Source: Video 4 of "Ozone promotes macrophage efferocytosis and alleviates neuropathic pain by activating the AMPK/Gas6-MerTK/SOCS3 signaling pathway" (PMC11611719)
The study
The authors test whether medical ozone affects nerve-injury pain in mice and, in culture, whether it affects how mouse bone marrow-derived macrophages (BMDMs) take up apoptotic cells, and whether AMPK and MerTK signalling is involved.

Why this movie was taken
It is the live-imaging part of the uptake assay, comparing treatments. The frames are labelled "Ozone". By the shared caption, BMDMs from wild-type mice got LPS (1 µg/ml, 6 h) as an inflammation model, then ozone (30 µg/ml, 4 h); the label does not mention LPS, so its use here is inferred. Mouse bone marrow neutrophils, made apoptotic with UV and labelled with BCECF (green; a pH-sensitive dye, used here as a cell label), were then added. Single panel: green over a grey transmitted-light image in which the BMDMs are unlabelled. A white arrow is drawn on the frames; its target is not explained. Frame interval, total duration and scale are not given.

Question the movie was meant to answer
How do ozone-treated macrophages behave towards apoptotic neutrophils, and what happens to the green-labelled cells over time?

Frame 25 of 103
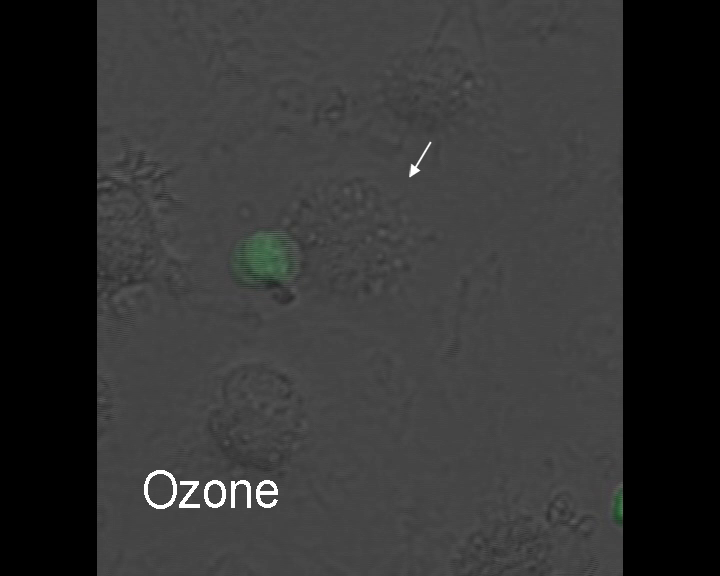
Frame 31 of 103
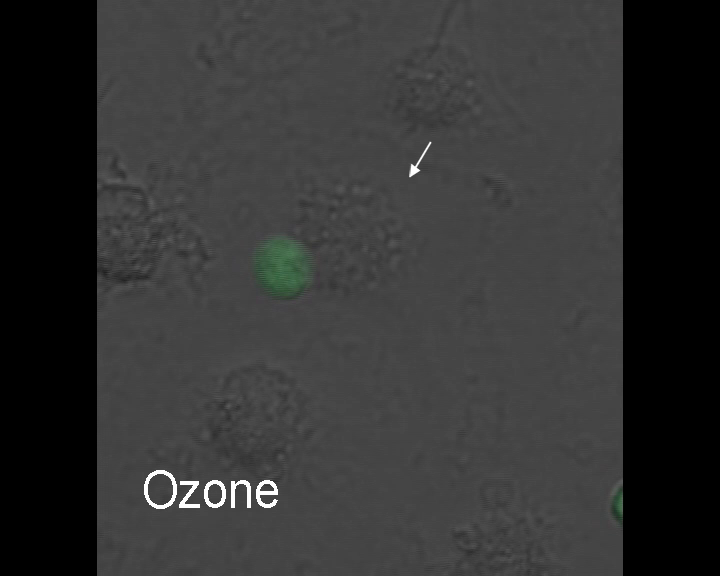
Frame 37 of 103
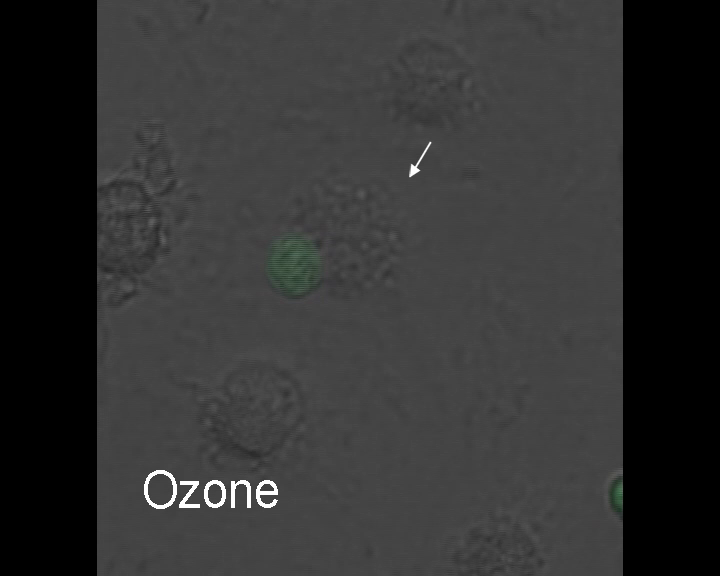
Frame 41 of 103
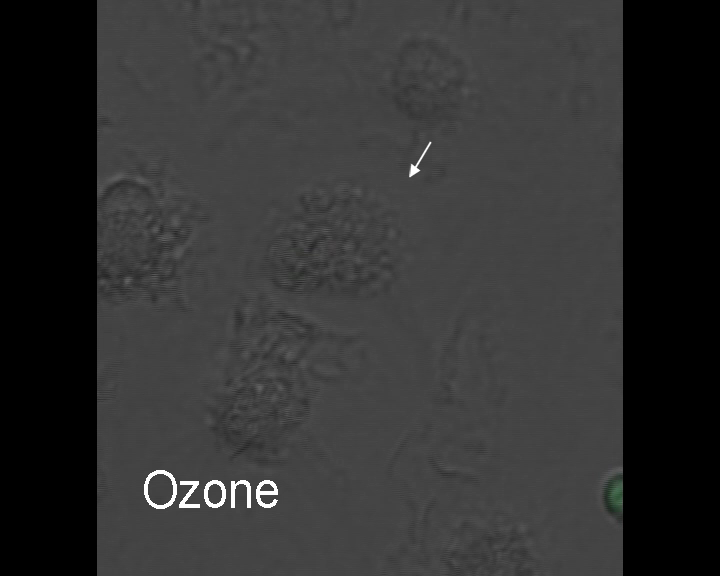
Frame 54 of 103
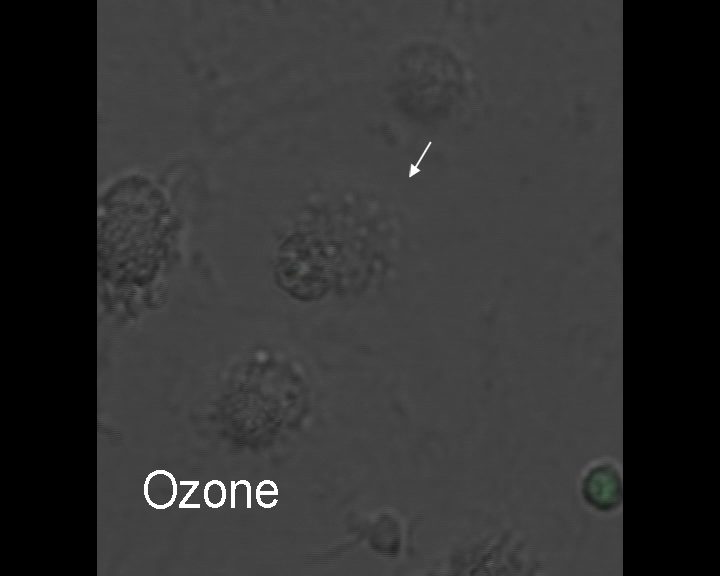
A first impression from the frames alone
A quiet macrophage sends a large protrusion to the corpse site just as BCECF disappears. Seen: the lower macrophage is compact and fairly quiet through frames 33–37. It raises spiky folds toward the corpse at 38, fills most of the gap with a broad protrusion at 41, reaches the corpse site near 44, and has largely withdrawn by 47–50. Dye loss begins at 37. Established: dying cells can release nucleotides and other attractants that macrophages sense. Inference: corpse leakage may have triggered the burst. It is a single coincidence, the neighbour ruffles throughout, and sharper focus around 38–41 could make existing folds easier to see.

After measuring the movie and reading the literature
Macrophage briefly reaches out as corpse loses dye
Once, in one movie, a dying neutrophil lost its dye almost instantly and within about one frame a nearby macrophage threw out a large fold on the side facing it and then pulled back; seven other dye losses did not show this, and the cause was not tested.

The cause of this event is untested, and the one repeat test that could be made went against a general rule: of 8 scored dye losses, only this one was followed by a large directed fold.

What is seen is clear. A BCECF-labelled apoptotic neutrophil sits against the central macrophage, bright until frame 36 and dark by 38. Splitting the interlaced fields shows one bright and one dark image inside frame 37, so the dye went in about one source image. A textured body remains. Sudden leakage fits, but BCECF also dims in acid and no membrane dye was used.

The lower macrophage lies 153 px away, centre to centre. Its corpse-facing side was still at baseline in the field where the dye was already gone. Spikes appear in frame 38 and strong folds in 39. The front area grows more than tenfold, fills the gap by 40-41 and has mostly withdrawn by 47-55, with a rebound at 50. The neighbour therefore did not touch the corpse before it dimmed.

Direction is good but not perfect. The first spikes were 35-55 degrees off the corpse, and the leading sector swung towards it by frame 40. Rear-left motion rose slightly in 38-40 before falling well below its earlier level.

It is not just focus. Two other macrophages in the field stayed flat and the fold travels and withdraws. Still, the background, central and left macrophages and far-field motion rose a little at the same time, so a shared disturbance remains possible.

Seven further losses in Videos 1, 3 and 5 gave no comparable burst. One had a 1.90x rise close to the corpse, and one had a spoiled baseline. Most were slower, in contact with or inside a macrophage, or without a compact neighbour at this range, so the negative is weak; it still lowers my confidence. Videos 6 and 7 could not be opened.

My best reading, at about 45%, is a brief attractant pulse from a leaking corpse. Coincident ruffling is close behind at about 35%. Nucleotides are plausible because dying cells attract macrophages through purinergic receptors, but nothing here identifies a signal, and nothing links the event to ozone.

The searched text, Figure 3 and the supplement do not report it. Protrusion towards a single dying cell is known in zebrafish microglia. What remains new is one well-timed example of a bystander's brief reach at the moment of dye loss. Timed lysis with apyrase or receptor blockers, over many corpses, would decide it.

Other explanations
Coincident spontaneous ruffling (about 35%). For: these macrophages ruffle, 1 event, 0 of 7 repeats, off-axis start. Against: front flat for 12 frames before and not matched in frames 56-103; onset within one frame of dye loss. Frames 1-24 cannot be scored because the corpse lay in the ring.
A shared disturbance (medium, stage or small focus change) that both stirred cells and broke the corpse (about 15%). For: right background, central and left macrophages also rise, far-field motion 1.24x. Against: top and bottom-right macrophages flat.
Focus artefact alone (about 3%). For: the background and central texture rise above; corpse-2 rim texture also rises later, 64 to 84 in 41-47, though that corpse was moving into view. Against: tenfold area growth that crosses the gap and withdraws.
The neighbour's touch broke the corpse (about 2%). Against: dye gone while the front was at baseline.
For the dye step alone: acid quenching in a phagosome rather than leak (perhaps 20%). For: BCECF dims in acid (established) and the corpse was at the edge of the central macrophage. Against: loss in about one source image, unlike slower fades in Videos 1 and 5. If true, a leak-based cause fails.

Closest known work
Nearest opened: PMC4553390 (passages). Zebrafish microglia extend protrusions towards a UV-ablated neuron within minutes and engulf it in 27 min on average. Same: protrusion towards one dying cell. Differs: in vivo, laser injury, responder engulfs rather than withdraws, not aligned to content loss. Left as new: only the close timing of dye loss and a bystander's brief unsuccessful reach, in one event.
PMC6779894 (opened, passages): ADP from dying melanoma cells attracts P2Y12+ macrophages; cites Elliott 2009 (not opened). Same: dying-cell signal to macrophages. Differs: population transwell assay, no single-cell timing.
Not opened: PMC7798195 (microglial process extension to danger signals); PMC8213124 (bleb-bound chemokines); Uderhardt 2019 cloaking, seen only as a reference in PMC8648768.

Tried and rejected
A general response to dye loss: 0 of 7 other losses (Video 3 events A, B and D also viewed). The Video 5 score is poor because a moving corpse inflated its baseline (0.24x). Ring scores in the 8 events: main 3.83x near and 1.84x mid (96th and 98th percentile); others 0.24-1.90x near. The main near ring includes the corpse and central macrophage, so it is not a pure bystander measure.
Focus or display as the whole story. Frame 37 as a real half-dim state; the first green field split was uninformative because both fields share one value, and blend fits were poor. 'Below lowM' and 'top M' regions in a check were contaminated by the label or arrow and redone with masks. A left-macrophage response: modest rise over strong prior ruffling, not claimed.

